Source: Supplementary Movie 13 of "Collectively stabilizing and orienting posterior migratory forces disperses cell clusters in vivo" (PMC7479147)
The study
The authors use two-photon imaging of living Drosophila embryos to study how primordial germ cells (PGCs), which start as a tight cluster enclosed by the endoderm, behave around the time the endoderm undergoes its epithelial-to-mesenchymal transition (EMT).

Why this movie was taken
It is the myosin II depletion condition; a separate movie shows the control. Maternally supplied myosin II regulatory light chain is GFP-tagged and is targeted for destruction in PGCs by a GFP-degradation system (degradFP) directed to the posterior pole. Untagged, resistant light chain is expressed in the soma to protect it. Magenta: lifeact-tdTomato, F-actin, expressed in PGCs. Green: myosin II light chain-GFP. The paper notes a GFP inclusion body can appear after degradation; nothing is marked in these frames. Single panel, single Z plane, 11 frames, clock 0 to 30 min (about 3 min apart if evenly spaced), after endoderm EMT. No scale bar is visible.

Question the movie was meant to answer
How do PGCs with depleted myosin II behave, as a group and individually, over the 30 min after endoderm EMT?

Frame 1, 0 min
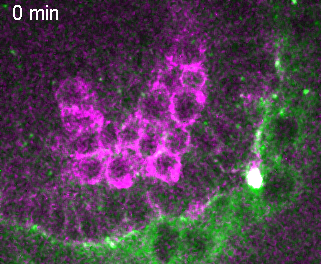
Primordial germ cells are carried into the embryo in the posterior midgut pocket, packed together and enclosed by endoderm. In normal embryos the endoderm then loses its epithelial junctions, and the germ cells separate and migrate individually through the loosened tissue toward the mesoderm. Myosin II pulls on cortical F-actin, generating the tension and cortical flow a cell could use to round up, detach from neighbours, retract its rear or move forward. Removing its light chain from germ cells, while protecting the soma with untagged light chain, asks which of these steps needs the germ cells' own contractility.

At the start, about a dozen germ cells in this plane are still mostly touching, as a loose, irregular group with two arms rather than a compact ball. Below them lies the layer they must cross: endoderm cells, still tall and side by side under the left half, about one and a half germ-cell diameters deep. A myosin-rich line marks the outer margin of this layer, with strongly myosin-GFP-positive tissue beyond it.

Lifeact outlines rounded germ cells, so a cortical actin shell persists. Several carry thicker actin on one side, often facing out of the group; one frame cannot show whether they are moving. Myosin-GFP forms no distinct cortical ring in them, whereas control germ cells have a strong one, densest where they face each other. The endoderm is also much dimmer than the tissue outside it, so the GFP loss probably is not confined to germ cells, although untagged light chain there would be invisible. The intense spot at the outer margin, strong for both markers, could be a GFP inclusion body, but its identity is uncertain.

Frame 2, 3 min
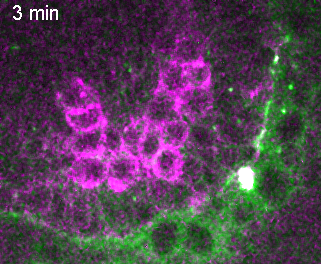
The germ cells stay together and largely keep their neighbours over these three minutes, but the actin beneath their membranes keeps reorganising. The lower-right cell had thick F-actin on its outward side and now has a more even, rounded ring. Its neighbour along the lower edge keeps a dense outward cap, yet its body has barely advanced. Cortical actin can therefore still build up on one side and redistribute without a visible myosin-GFP ring, probably through polymerisation and turnover. In many migrating cells, contractility is needed to turn such asymmetry into cortical flow and displacement; whether that step fails here needs a longer view.

In the upper arm, a large cell loses its sharp outline and outward actin patch, which could be remodelling or a shift out of this single plane. Beneath the group, the endoderm cells are still tall and side by side, and myosin still lines their outer margin. The intense spot moves along with that margin by about a quarter of a germ-cell diameter toward the group, while the germ cells hardly shift; the outer tissue is therefore moving on its own, and the spot reports its motion rather than drift of the whole field.

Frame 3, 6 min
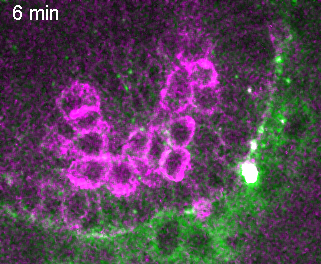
The germ cells re-polarise their cortical actin but still do not disperse. The lower-right cell, which had just evened out into a ring, again has thicker F-actin on its outward, lower side, and the cell above it now has a thick outward crescent. Meanwhile the dense cap on the lower-edge cell has spread into a broader, weaker patch. Actin asymmetry therefore forms and dissolves within minutes without a complete myosin-GFP ring. A faint GFP strip does lie along the inner sides of the right-hand cells, where control germ cells concentrate myosin, so some residual motor may remain.

The right-hand cells shift outward by about a quarter of a cell diameter; the outer margin of the endoderm also shifts, so tissue movement may account for part of this. The two polarised cells stay in contact with each other. Above them, the group looks looser where a connecting cell is no longer outlined, although it may have left the plane.

The endoderm is less orderly: its tall parallel profiles give way to more irregular ones, which fits a layer losing its epithelial form. At its outer margin a compact, lifeact-rich body about two-thirds of a germ cell across becomes distinct; it could be a germ cell already through the layer and cut near its edge, or a fragment.

In the left arm, a thick actin band marks the contact between the top two cells; whether it reflects adhesion or one cell's cortex cannot be resolved.

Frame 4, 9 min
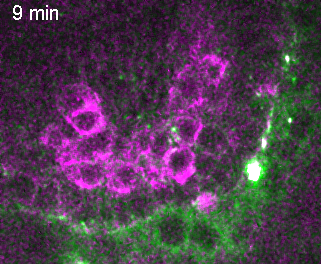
The germ cells keep shifting F-actin around their cortex without turning it into travel. The lower-right cell concentrates actin into a thicker, slightly pointed cap on its lower, outward side, yet its small displacement nearly matches that of the intense spot at the tissue border, so drift explains most of it. Its upper neighbour's broad crescent shrinks to a short outward strip. One cell thus reinforces its polarity while the adjacent one weakens, suggesting that each regulates its own actin.

In the left arm, the second cell now has a thick actin ring continuous with the earlier contact band, so much of that band probably belonged to this cell's cortex. It remains pressed against its neighbours.

Small myosin-GFP puncta beside the upper right-hand cell are now clearer; they could be residual myosin, degradation aggregates or intervening somatic material, but they form no cortical ring. The upper arm and central cells look fainter, probably partly from a change in focal plane, so their lost outlines do not show dispersal.

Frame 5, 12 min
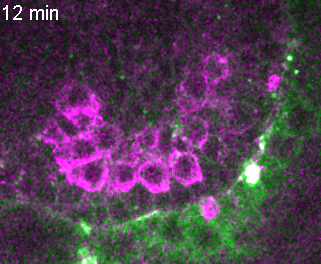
The germ cells now polarise their actin in a shared direction: four neighbours along the lower edge each build thicker F-actin on the side facing the endoderm, yet they stay in contact side by side. The third cell, previously indistinct, now has a clear ring with a broad outward crescent; some of its sudden clarity is probably a focal shift. In normal embryos, germ cells in the cluster orient radially before dispersing, with rear proteins such as myosin toward the cluster centre [PMC9473612], so orientation may survive depletion while detachment or propulsion lags.

The lower-right cell spreads its pointed cap along its lower and right sides and shifts outward by about a quarter diameter, opposite to the slight sideways shift of the intense spot, so this step is less easily explained by tissue movement. It is now pressing into the endoderm layer rather than crossing empty space.

In the left arm, the second cell's thick ring gives way to a smaller, irregular outline. Myosin-GFP puncta remain between the right-hand cells, without a visible cortical ring.

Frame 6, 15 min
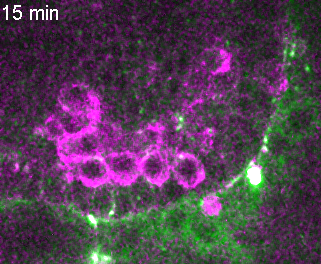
The germ cells hold their outward polarity but do not yet convert it into advance. All four lower cells keep thicker F-actin facing the endoderm, and the third narrows its crescent into a pointed cap, yet the three left ones sit slightly farther inward. The outer margin of the endoderm beneath the left ones has moved inward too, so tissue movement probably carries them. The lower-right cell again edges outward, but only slightly, and remains beside its neighbour. Waiting like this is not abnormal in itself: in the control, cells lined up against the endoderm also hold for about ten minutes before entering it, although the two clocks may start at different points.

The endoderm between the germ cells and its outer margin has thinned to about one germ-cell diameter, and its cells, tall at the start, are now short and rounded, with myosin puncta at some contacts. The barrier is therefore changing while the germ cells wait.

The far upper cell now concentrates actin in an outward crescent as the rest of its ring fades, so polarity is not confined to the lower row. Cells between them have lost their outlines, probably partly by leaving the plane, so this is not proof of dispersal.

A GFP-positive punctum persists at the inner edge of the lower-right cell, opposite its thicker actin. It could be residual myosin at the cell's rear or an inclusion body, but the cell still shows no continuous myosin cortex.

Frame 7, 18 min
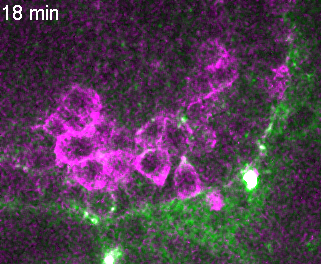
The lower-right germ cell now turns polarity into displacement, changing from a ring to a teardrop whose broad, actin-rich front crosses the thinned endoderm and reaches its myosin-lined outer margin. It advances about a quarter to a third of its diameter, and a gap opens beside its former neighbour. Part of the contact comes from the margin edging inward. Its inner end tapers to a point where F-actin and GFP coincide, roughly where the punctum sat at 15 min. This is probably a rear still tethered to cells behind it. Wild-type germ cells leaving the cluster take the same teardrop form, with lifeact gathering in the tail, so the shape does not itself show weak contractility. The GFP could be residual myosin working at the rear, where myosin normally collects, or an inclusion body.

The third cell becomes angular and concentrates F-actin into an outward wedge, yet barely moves. The left-hand cells remain packed, so any separation in this plane is limited to one cell.

Outlines reappear in cells behind the lower row and in the upper arm, supporting the earlier view that they had left the plane rather than dispersed.

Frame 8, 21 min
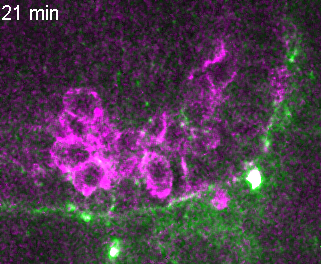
The third germ cell along the lower edge now turns its outward wedge into a forward extension, so cells with depleted myosin are not simply stuck. Its actin-rich front advances about 40% of a cell diameter through the endoderm while its rear hardly shifts, stretching the angular cell into an oval. The outer margin of the endoderm stays nearly still, so tissue movement explains little of this. Actin polymerisation probably pushes the front forward, although no myosin or force readout shows this directly. The lagging rear is a normal stage of departure as well: wild-type cells also elongate before their rear lets go.

The teardrop cell loses its outline, leaving an F-actin strand near its former rear and side. It may have left the plane or flattened against the outer margin; its detachment, inferred at 18 min, therefore remains unconfirmed.

In the left arm, the lowest cell gathers actin into an outward point but stays pressed against its neighbours. Polarity is shared across the group, whereas visible extension still occurs in single cells.

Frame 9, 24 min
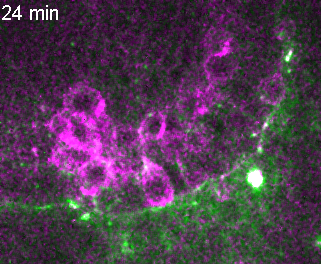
The third germ cell now carries its extension to the outer margin of the endoderm, repeating the teardrop shape its neighbour took at 18 min. Its broad F-actin front advances roughly another quarter of a cell width and meets the myosin-lined margin. Its rear also moves forward, but less, and narrows to a point where F-actin coincides with a small, distinct GFP punctum. Two cells with the same shape suggest a shared way of moving, and wild-type cells use it too: actin probably drives the front while a tethered rear is dragged along. The punctum could be residual myosin or an inclusion body, so rear contractility cannot be ruled out.

The earlier teardrop cell still shows only a side strand, leaving its fate open. Behind the third cell, another regains a ring with F-actin thickened on one side, probably by entering the plane. In the left arm, the lowest cell's outward point broadens into a cap without clear advance, and its neighbours remain packed.

The compact lifeact-rich body just outside the margin, present since 6 min, has almost gone from this plane. Farther along the margin, toward the upper right, a dim lifeact ring appears just inside it. Either could be a germ cell that left the group out of view, so this plane may undercount crossings.

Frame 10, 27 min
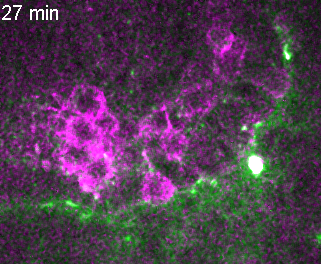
The third germ cell now draws its body up against the outer margin of the endoderm while its rear stays anchored, so the teardrop becomes a compact body trailing a thin F-actin strand. The front barely advances. The rear of the body moves forward by about half a cell width, but the strand's inner tip remains near where the GFP punctum sat, slightly farther inward. This strengthens the tether interpretation: the cell can move forward with depleted myosin while its tail probably stays attached to cells behind and is stretched. A stretched tail is also a normal stage, since departing wild-type cells draw one out before some of them shed it. Any residual myosin in the tail is still unresolved. The strand left by the earlier teardrop cell is no longer visible; it may have retracted, broken or left the plane.

To the right, the outer margin buckles inward: the intense spot and the myosin line beside it jump by nearly half a cell diameter toward the group, while the left side of the margin hardly moves. The endoderm is therefore pressed or pulled locally, not drifting with the whole field.

The left-hand cells remain packed. Their lowest member keeps its outward actin cap without advancing, while fine F-actin projections now extend from the upper outer edge.

In the upper arm, the thick actin band now borders a ring on its other side, so it may mark a contact between cells rather than an outward crescent.

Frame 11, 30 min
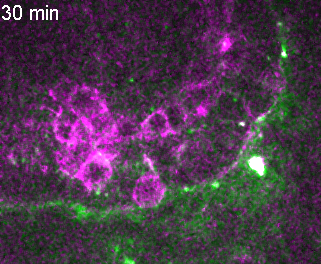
The third germ cell now rounds up at the outer margin of the endoderm without retracting its tail. Its outward F-actin bias fades into a nearly even ring and the body slides sideways along the margin by about a quarter to a third of its diameter, while the strand's inner tip stays close to its 27 min position. Rounding therefore does not require a visible myosin cortex. It probably reflects membrane and residual cortical tension once the front stops pushing. The persistent tail could mean failed detachment, but wild-type germ cells either shed their tails or keep them for many minutes, so one retained tail does not show a defect. GFP overlaps F-actin along the strand, so residual myosin or aggregated GFP remains possible.

In the left arm, the lowest cell loses its outward cap and shows thicker F-actin on its inner side, where it meets its neighbours, without advancing. Its polarity was not stable, though a focal shift may contribute.

Across 30 minutes, these germ cells repeatedly polarise and two cross the endoderm to its outer margin in this plane, but much of the left-hand group stays together and the one crossing cell followed to the end keeps its tail. In the control over 30 minutes, about four cells reach the outer margin along the lower side, while others also remain clumped in the middle. The difference is one of degree here: it fits slower separation with less myosin, but does not prove it.

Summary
Germ cells leave the cluster by polarising cortical F-actin, extending a front, crossing the endoderm and releasing their neighbours; myosin contractility can help detach and retract the rear. Here the germ cells show no continuous myosin-GFP cortex, whereas control germ cells have a strong one; the tissue outside the endoderm keeps its signal, but the endoderm is dim too. From 0 to 9 min the cells stay grouped and their actin caps form and dissolve within minutes, so polarising needs no detectable myosin ring. Meanwhile the endoderm changes from tall, side-by-side cells to short, rounded ones by 15 min, and thins. At 12–15 min four neighbours share outward polarity but barely advance. One becomes a teardrop reaching the endoderm's outer margin at 18 min, but its outline is lost at 21 min and its fate is unknown. The third cell elongates at 21 min, meets the margin by 24 min, then compacts and rounds up by 30 min with a thin F-actin tail still pointing back toward the group. Probably actin assembly drives the front while a tethered rear follows. The left-hand cells remain packed throughout.

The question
Partly answered. As a group, many germ cells fail to disperse: the left-hand cells remain together at 0, 15 and 30 min, although the right side thins and some cells leave the plane. Individually, they are not paralysed: they polarise repeatedly (9 and 15 min), and two reach the outer margin (18 and 24 min). In the control movie, about four cells along the lower side reach it within 30 min of the start of endoderm EMT, yet a clump also remains. Teardrops, lagging rears and tails, shed or retained, also occur in wild-type cells, so none of these shapes is by itself a myosin defect. The movie therefore fits slower or rarer separation better than lost motility or polarity. Depleting the Rho activator RhoGEF2 from germ cells likewise slows detachment and crossing [PMC9473612]. One plane, one embryo per condition, possibly offset clocks and residual myosin prevent a firm count.

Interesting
First, GFP puncta coincide with F-actin at the rear of both teardrop cells (18, 24 min) and GFP overlaps the final tail (27–30 min). Control germ cells concentrate myosin on their inner, rear side, so residual motor in the cells that do leave is a real possibility; trapped aggregates are the alternative. An independent heavy-chain marker and photobleaching would help.

Second, the endoderm between the germ cells and its outer margin thins from about one and a half cell diameters at 0 min to about one at 15 min and a little over half at 30 min under the left-hand cells. The barrier therefore shortens the journey by itself. I am fairly sure of the thinning in this plane, not its cause; volumetric tracking with an endoderm membrane marker would test it.

Third, a compact, lifeact-rich body about two-thirds of a germ cell across sits at the outer margin, faint at 0–3 min, clear from 6 to 21 min and almost gone by 24 min; a dim ring appears elsewhere along the margin at 24–27 min. These could be germ cells that crossed out of plane or earlier, or fragments. My confidence is low; Z-stacks with Vasa and nuclear markers would distinguish these.

